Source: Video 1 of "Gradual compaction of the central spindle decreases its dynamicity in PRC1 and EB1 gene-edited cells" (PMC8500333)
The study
The authors use CRISPR/Cas9 to put fluorescent tags on the proteins EB1 and PRC1 at their own genes in human hTERT-RPE1 cells, so that they are made at close to natural levels, and film them in live cells to study microtubules and the spindle during division.

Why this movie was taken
It is part of the basic description of the cells with tagged EB1. EB1 carries monomeric GFP (green) at its N-terminus, leaving the C-terminus, which recruits partner proteins, free. EB1 is known from earlier work to bind the growing ends of microtubules. No drug or other perturbation is described for this movie; only the EB1 channel is shown. Spinning disk confocal microscopy. Left panel: interphase, 4 frames per second, about 7 s in total. Right panel: anaphase, 30 frames per minute (2 s apart), 1 min in total. The panels therefore run on different clocks, each printed as min:s. Scale bar 10 µm, printed in the right panel.

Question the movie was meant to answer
Where is EB1 with this tag found in interphase and anaphase cells, and how does its signal behave over time?

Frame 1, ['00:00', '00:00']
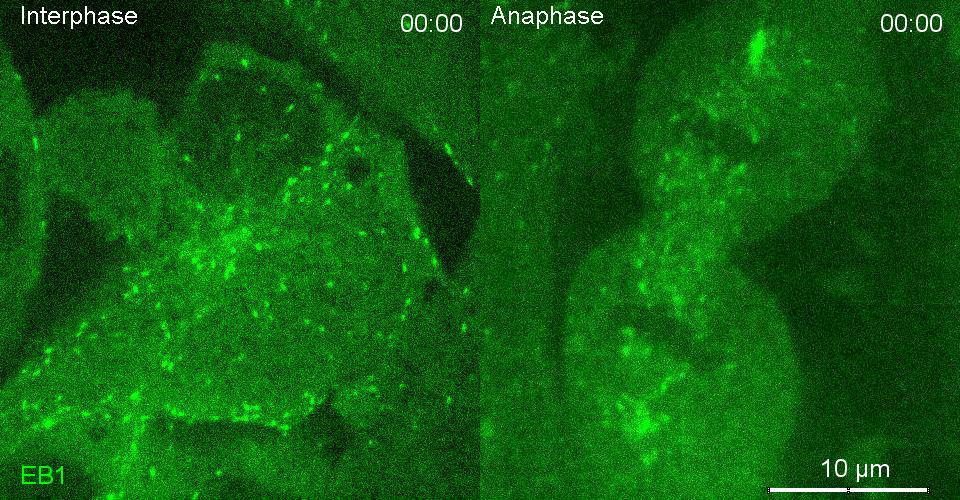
Microtubules in these cells grow by adding GTP-tubulin at their plus ends, and EB1 recognises the young lattice there. From earlier work, each EB1 molecule stays on the lattice only briefly, and binding sites vanish as GTP is hydrolysed behind the tip, so a growing end carries a short comet while a shrinking end loses it. EB1's C-terminus recruits partner proteins, which is why the tag sits at the N-terminus. The movie asks whether EB1 made from its own gene marks growing ends in both cell states, and how those ends behave.

In interphase, EB1 sits in discrete spots and short dashes over a diffuse, presumably unbound cytoplasmic pool. The spots crowd in one central region, probably around the centrosome where microtubules are nucleated, and others lie out along the cell margins, consistent with an array whose plus ends reach the periphery.

The dividing cell is already in late anaphase, with its waist narrowed between two rounded halves. EB1 concentrates near both spindle poles, and many small spots fill the midzone, suggesting numerous growing ends between the separating chromosomes. The chromosomes are unlabelled, but probably occupy the EB1-poor bands on either side of the midzone. Growth direction cannot be judged from one frame.

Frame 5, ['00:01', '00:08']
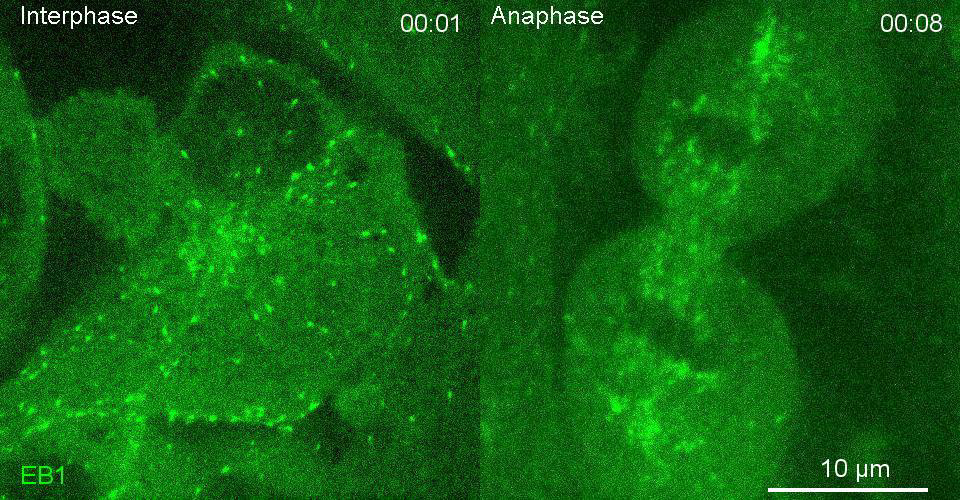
Individual microtubules are elongating in the interphase cell. Over about one second, many EB1 spots keep their brightness but shift about 0.2–0.3 µm, assuming the scale bar applies to this panel. Those over the presumed nucleus and in the surrounding cytoplasm move mostly away from the central cluster, supporting a radial array growing plus-end outward. Such steady displacement fits a binding zone renewed at each advancing tip as older sites behind it expire. Spots still line the cell edge, where ends probably arrive or grow along the cortex.

The dividing cell is already cleaving: over eight seconds the waist narrows from about 5.8 to 4.9 µm in this plane, probably as an unlabelled contractile ring closes. EB1 spots still run through it. Near both poles the compact signal becomes more streaked, and in one half EB1 fills in along the poleward side of the EB1-poor band, probably as ends grow from the pole toward and around the chromosomes, though a focus shift could contribute. The bands persist, supporting chromosome exclusion. Midzone spots rearrange too much between frames to assign direction.

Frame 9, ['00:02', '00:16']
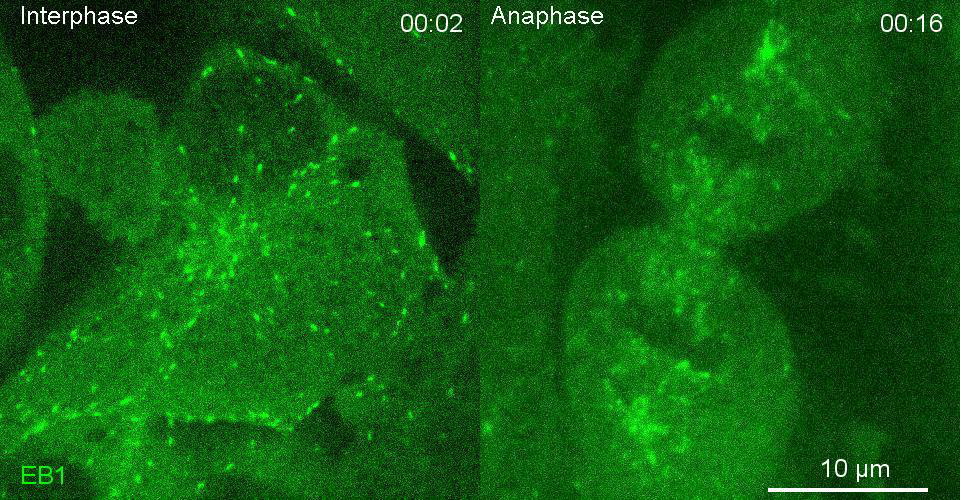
Interphase microtubules keep growing outward at a steady pace. EB1 comets over the presumed nucleus and in the outer cytoplasm advance roughly another 0.2–0.3 µm in about a second, if the scale bar applies here, without obvious fading. That persistence suggests tubulin addition is keeping pace with maturation of the binding sites behind each tip. At the cell edge facing the gap, one bright, elongated EB1 signal slides about 0.25 µm parallel to the edge, as expected if an end keeps growing along the cortex after reaching it, or several ends do so together.

In anaphase, EB1 near the pole of one half becomes compact again, while a loose row of spots now runs from near that pole toward the lateral cortex, probably ends of astral microtubules. In the other half, EB1 remains along the poleward face of the EB1-poor band although individual spots change. This makes a passing focus shift less likely and suggests that growing ends repeatedly occupy the chromosome border. The furrow keeps closing, to about 4.4 µm, and midzone spots inside it turn over too quickly to track at two-second spacing.

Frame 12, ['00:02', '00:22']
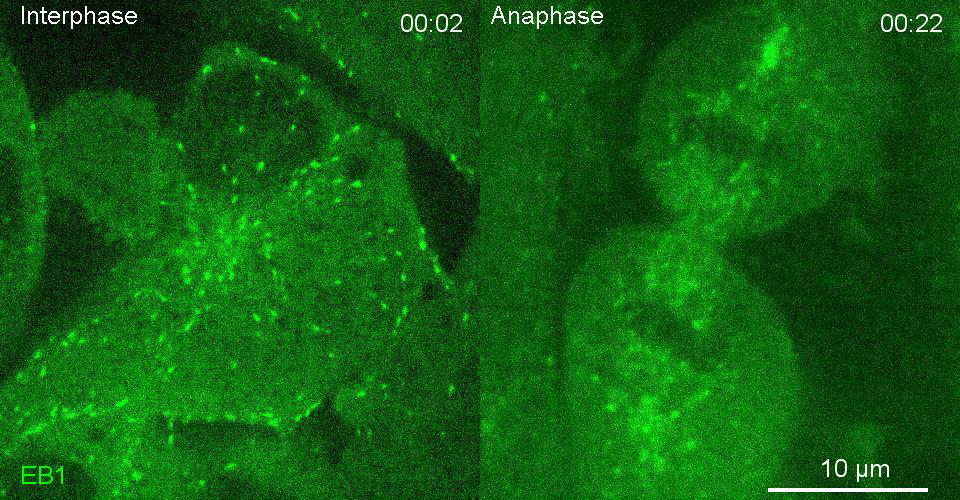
In interphase, microtubules extend only slightly, as expected in under a second: EB1 comets advance by a median of about 0.16 µm, so the pace is unchanged. The central cluster and the spots lining the cell edge keep their arrangement, so tip labelling remains steady.

In anaphase, EB1 marks a changing set of ends around stable poles. In one half, the strong spots on the poleward chromosome border fade within about four to six seconds, while separate spots and a short streak spread out around the pole. The polar focus persists, probably because new ends keep leaving it as others pause, shrink or grow out of focus. In the other half, the row toward the lateral cortex has dispersed, so those presumed astral ends were a transient group.

One EB1 spot stays near the midzone-facing edge of an EB1-poor band for several seconds, perhaps a slowed end or successive ends arriving at the chromosomes. The bands hold their positions while the waist narrows further, from about 4.4 to 4.0 µm, so EB1 rearranges within seconds inside a cell whose cleavage advances more gradually.

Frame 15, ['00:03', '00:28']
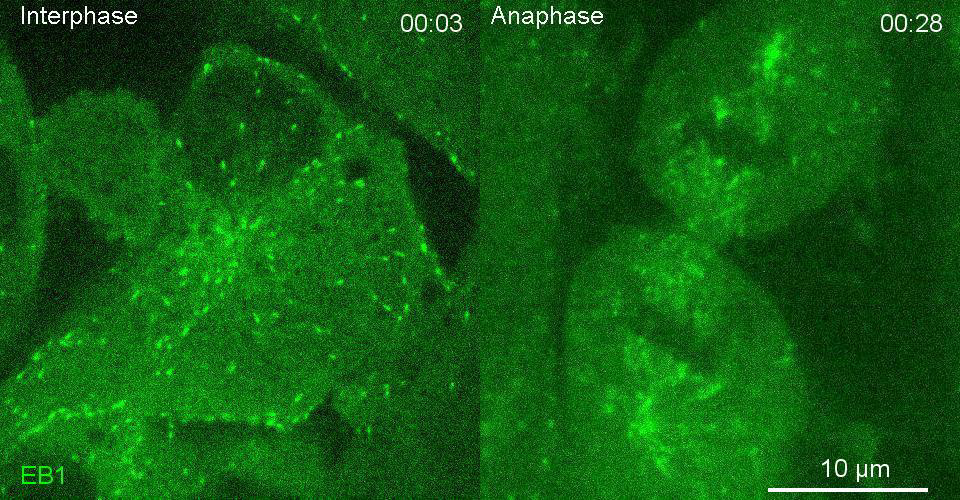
In anaphase, the furrow closes to about 3.4 µm, and at the end of the interval a thin EB1-poor seam begins to cross the waist, so the two halves are starting to separate in this plane. EB1 is still dense on both sides of it, but breaks into different spots and short streaks in each frame, so midzone growth continues without a readable direction.

New microtubule ends grow into the chromosome borders as older ones are lost. In the half whose polar ends had scattered, EB1 again forms short streaks fanning out from the pole, and signal returns along the poleward face of the EB1-poor band, which supports repeated growth up to the chromosomes. In the other half, a spot on that same face brightens and stays for about four seconds, probably several ends converging or an end slowed against chromatin. The spot on the midzone-facing edge noted earlier fades in place over six seconds, as expected if that end stopped growing and lost its binding sites, although it could have left the focal plane.

Interphase comets advance only slightly in under a second, still with stable brightness, and the central cluster and edge spots persist.

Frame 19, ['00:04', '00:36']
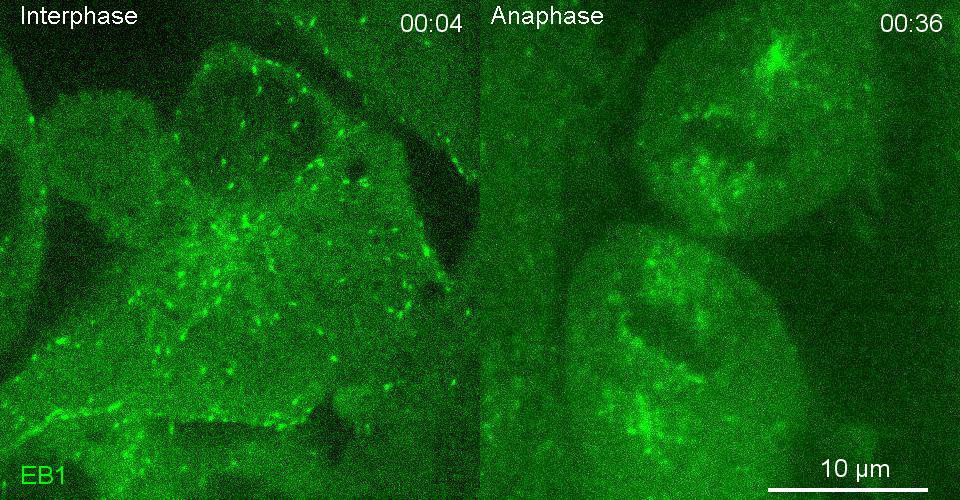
The two daughter halves pull apart in this plane: the waist narrows from about 3.4 to 2.5 µm and EB1 across it falls by nearly half, while EB1 just to either side stays strong. Midzone EB1 therefore begins to split into two groups, either because growing ends are lost from the centre or because the remaining bridge is too thin or lies outside the focal plane.

Microtubule ends from both poles now line the poleward side of each presumed chromosome mass. In one half, the bright EB1 spot on that border disperses within about two seconds and a thin row takes its place, while the polar focus becomes compact and then sprouts short rays. In the other half, scattered border spots settle into a nearly continuous line as the polar signal shifts from clump to streak. Ends probably reach the chromatin and slow, pause or grow along its surface. On the midzone-facing edge of one band, an EB1 patch persists for about eight seconds, too long for one freely growing tip, so slow or successive ends are likelier.

In interphase, comets over the presumed nucleus advance about 0.2 µm in a second, and EB1 still lines the cell edges.

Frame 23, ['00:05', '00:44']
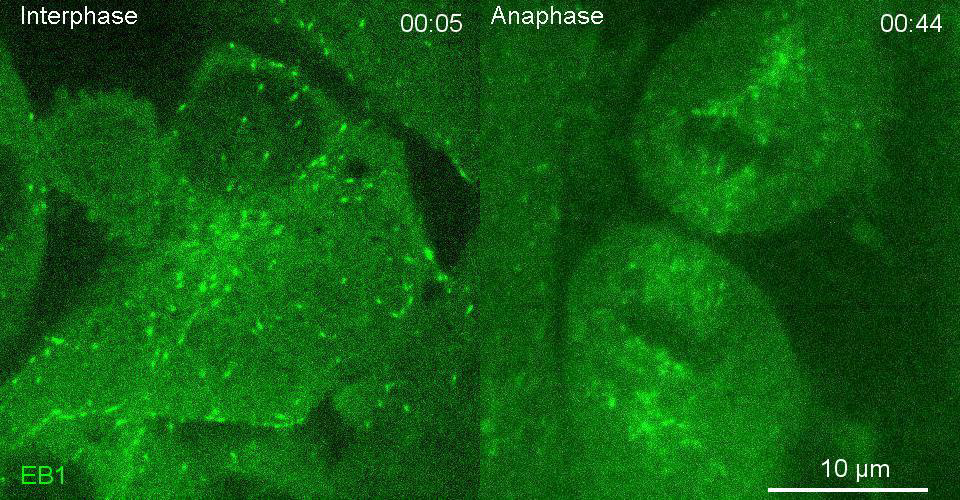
In anaphase, microtubule ends from one pole now form a track to the chromosomes. In the half with the compact polar focus, EB1 stretches from the pole over about six seconds until a beaded streak joins it to the row on the poleward face of the EB1-poor band. Several ends probably follow neighbouring paths, perhaps along a bundle. The row itself persists while its spots change, which strengthens the case for successive ends arriving and slowing at chromatin. In the other half, the border line breaks up and returns within about four seconds as a thicker patch, while the polar signal spreads.

The furrow nearly closes in this plane, from about 2.5 to roughly 1 µm, and little EB1 is left across it. On either side some midzone EB1 forms short streaks roughly along the spindle axis, as expected from growth within interpolar bundles. One streak reaching the furrow margin lasts two to four seconds, then goes; its direction remains unclear.

Interphase comets over the presumed nucleus advance about another 0.3 µm, and EB1 still lines the cell edges, so outward growth remains steady.

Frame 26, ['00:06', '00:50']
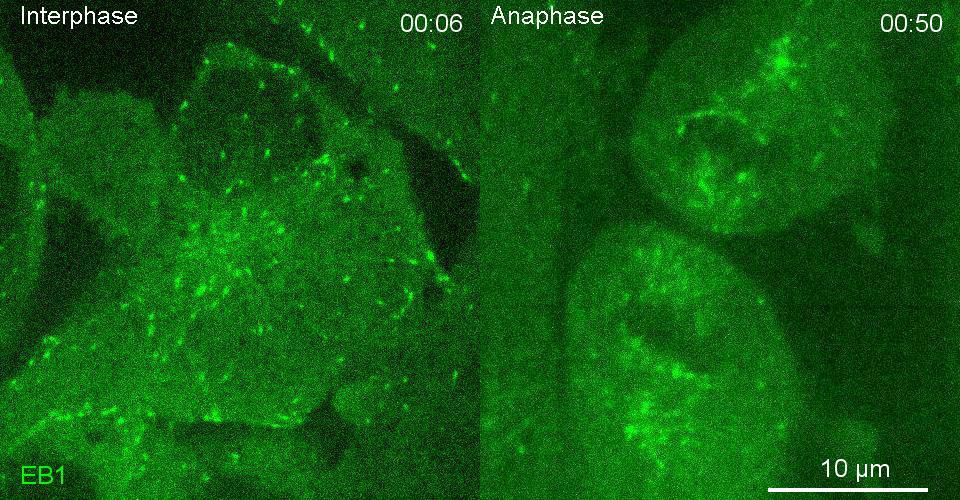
In anaphase, microtubule ends now appear to grow around the chromosomes as well as up to them. In the half that had the polar track, the track breaks up within about two to four seconds, so it was a passing group of ends rather than a lasting path. EB1 on the poleward face of the EB1-poor band then thins into a continuous arc that bends round the band's lateral edge, with a brighter spot at its tip. At 5 µm or more the arc is far longer than a typical comet, so it probably holds several ends in a row, or some EB1 along curved microtubules. A spot at the band's opposite end stays for the whole six seconds, suggesting stalled or successive ends, while the pole tightens into a bright focus with short rays.

In the other half, the border line persists as its spots change. Midzone EB1 in the first half gathers into fewer, stronger spots and streaks, still without readable direction. By the end of the interval an EB1-poor seam crosses the whole waist and no bridge is resolved in this plane, so the two midzone groups lie in separate halves.

Interphase comets advance only slightly in under a second, with the array unchanged.

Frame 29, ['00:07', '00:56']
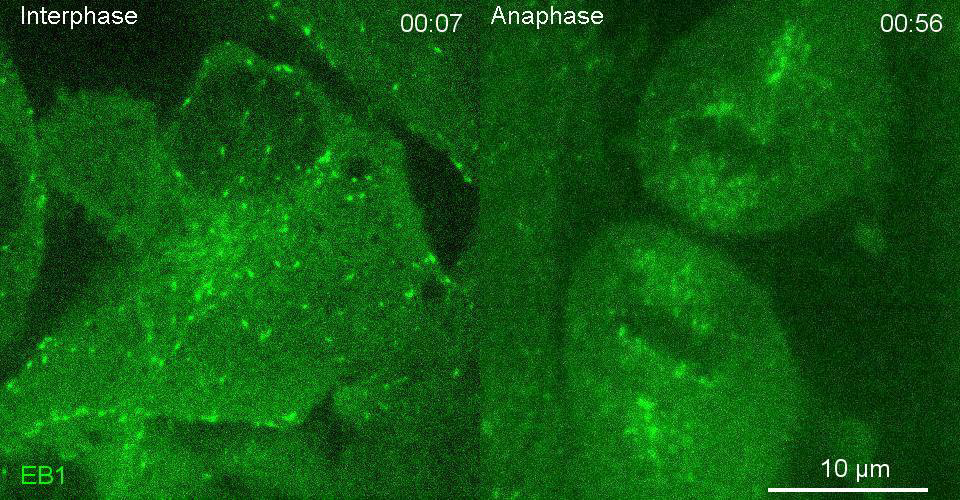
In anaphase, the microtubule ends that curved round the chromosomes are lost or grow away within seconds. The EB1 arc turns beaded by about two seconds but still spans the poleward face. By four seconds it has collapsed to a short, bright bar at its crown, with only weak signal toward the band's edges. So the arc was probably a passing set of ends rather than EB1 coating a stable curved microtubule, although part of it could have left the focal plane. The bar persists to the end of the interval, probably as several ends converging or slowing at chromatin. Meanwhile the polar focus lengthens into a streak, suggesting ends leaving along neighbouring paths.

The strong midzone spots in that half give way within two seconds to many finer, weaker ones, so growth continues there on different ends. In the other half, the border row breaks into separate spots while its lateral spot endures. The seam between the halves stays empty of EB1 spots, and the bands hold their positions.

In interphase, comets over the presumed nucleus advance about 0.2 µm, still bright, and EB1 still lines the edges. A hooked EB1 group near one margin draws up into one compact spot, probably as some ends on the curve bunch together and others finish growing.

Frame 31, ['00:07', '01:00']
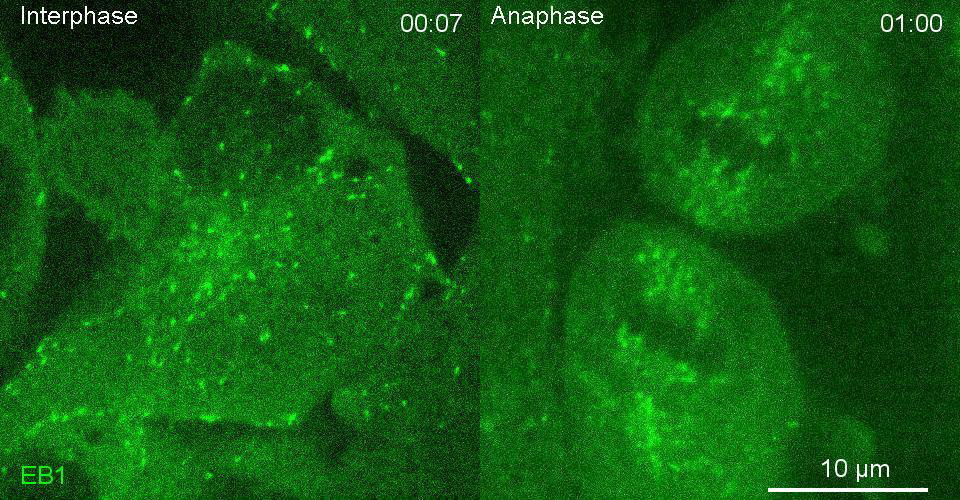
In anaphase, both poles keep sending growing ends toward the chromosomes and outward to the end of the movie. In the half where the arc broke up, the polar EB1 streak spreads over four seconds into a broad scatter of spots, and the bar at the chromosome border shrinks to a spot and then gives way to a jagged row, probably as converged ends part and others arrive. In the other half, the polar signal lengthens toward the chromosomes and the border row thickens into two clusters, one at the persistent lateral spot. Separate EB1 spots appear between this pole and the lateral cortex, then blur into a faint streak within two seconds, probably another brief group of astral ends. Midzone spots strengthen again in both halves, with no readable direction and with the EB1-poor seam still between them.

Interphase comets shift only slightly in half a second, and EB1 still lines the edges. Throughout, tagged EB1 remains dynamic at presumed growing ends in both states. Over the minute the chromosome bands scarcely separated, while the furrow closed from a waist of nearly 6 µm to no resolved bridge in this plane.

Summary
Microtubules grow at their plus ends, and EB1 binds the young lattice there, so each EB1 spot probably marks a growing end. In interphase (0–7 s), many EB1 comets move steadily away from a central cluster, presumably the centrosome. Moving comets advance at a median of about 0.23 µm per second if the scale bar applies to this panel, and others run along the cell margins, one for the whole movie.

In late anaphase (0–60 s), EB1 concentrates at both poles and fills the midzone. Rows form and break up on the poleward side of the presumed chromosomes, clearest at 36 s, with an arc around one mass at 50 s that is gone by 54 s.

Cleavage is the main change in the dividing cell. The waist narrows in this plane from about 5.8 µm at 0 s to 3.4 µm at 28 s and 2.5 µm at 36 s, and no bridge is resolved from 50 s. EB1 across the waist falls most between about 28 and 44 s, leaving two midzone groups with a gap between them. The EB1-poor bands stay nearly 13 µm apart throughout.

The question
The movie answers this clearly for location and partly for behaviour. In interphase, tagged EB1 sits in comets across the cytoplasm, in a central cluster and along the margins, over a diffuse pool; frames from 0 to 7 s show this, and comets advance with stable brightness. In anaphase, EB1 is at the poles, on chromosome borders and in the midzone (0, 36 and 60 s), and individual spots change within seconds while the poles persist. The movie does not prove plus-end binding, since tubulin is not labelled. Two-second spacing also prevents reliable tracking of direction and speed in the midzone, so growth in the two states cannot be compared. In other epithelial cells, EB1 comets are shorter in anaphase than in interphase at matched growth rates (PMC13322201). In the study's faster movie of other cells (Video 3), EB1 streaks run from the chromosomes toward the midzone centre in both halves of a telophase cell.

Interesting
1. Midzone EB1 separates into two groups as the furrow closes. Growing ends may become excluded from the compacting overlap, or the bridge may leave the focal plane. In Video 3, EB1 extends across the PRC1-marked overlap in a late anaphase cell, but in a telophase cell it drops sharply at the PRC1 peak although that bridge is in focus. This makes exclusion plausible, but I am confident only of the split in this plane. Z-stacks of one cell with labelled tubulin and tagged PRC1 would distinguish these.

2. EB1 rows recur on the poleward chromosome face. Video 3, where DNA is labelled, supports reading the EB1-poor bands as chromosomes. Ends may stall against chromatin, or pass around it, or grow along the reforming nuclear envelope. Recurrence is clear; the mechanism is a guess. Faster volumetric imaging with DNA and envelope markers would test it.

3. In interphase, a lobe with a ragged margin beside the main cell contains diffuse EB1 but few comets. It may be an actin-rich protrusion that microtubules rarely enter, or part of a cell whose microtubules lie outside the plane. Confidence is low. Actin and tubulin labels in z-stacks would tell, followed by Arp2/3 inhibition to see whether comets enter.

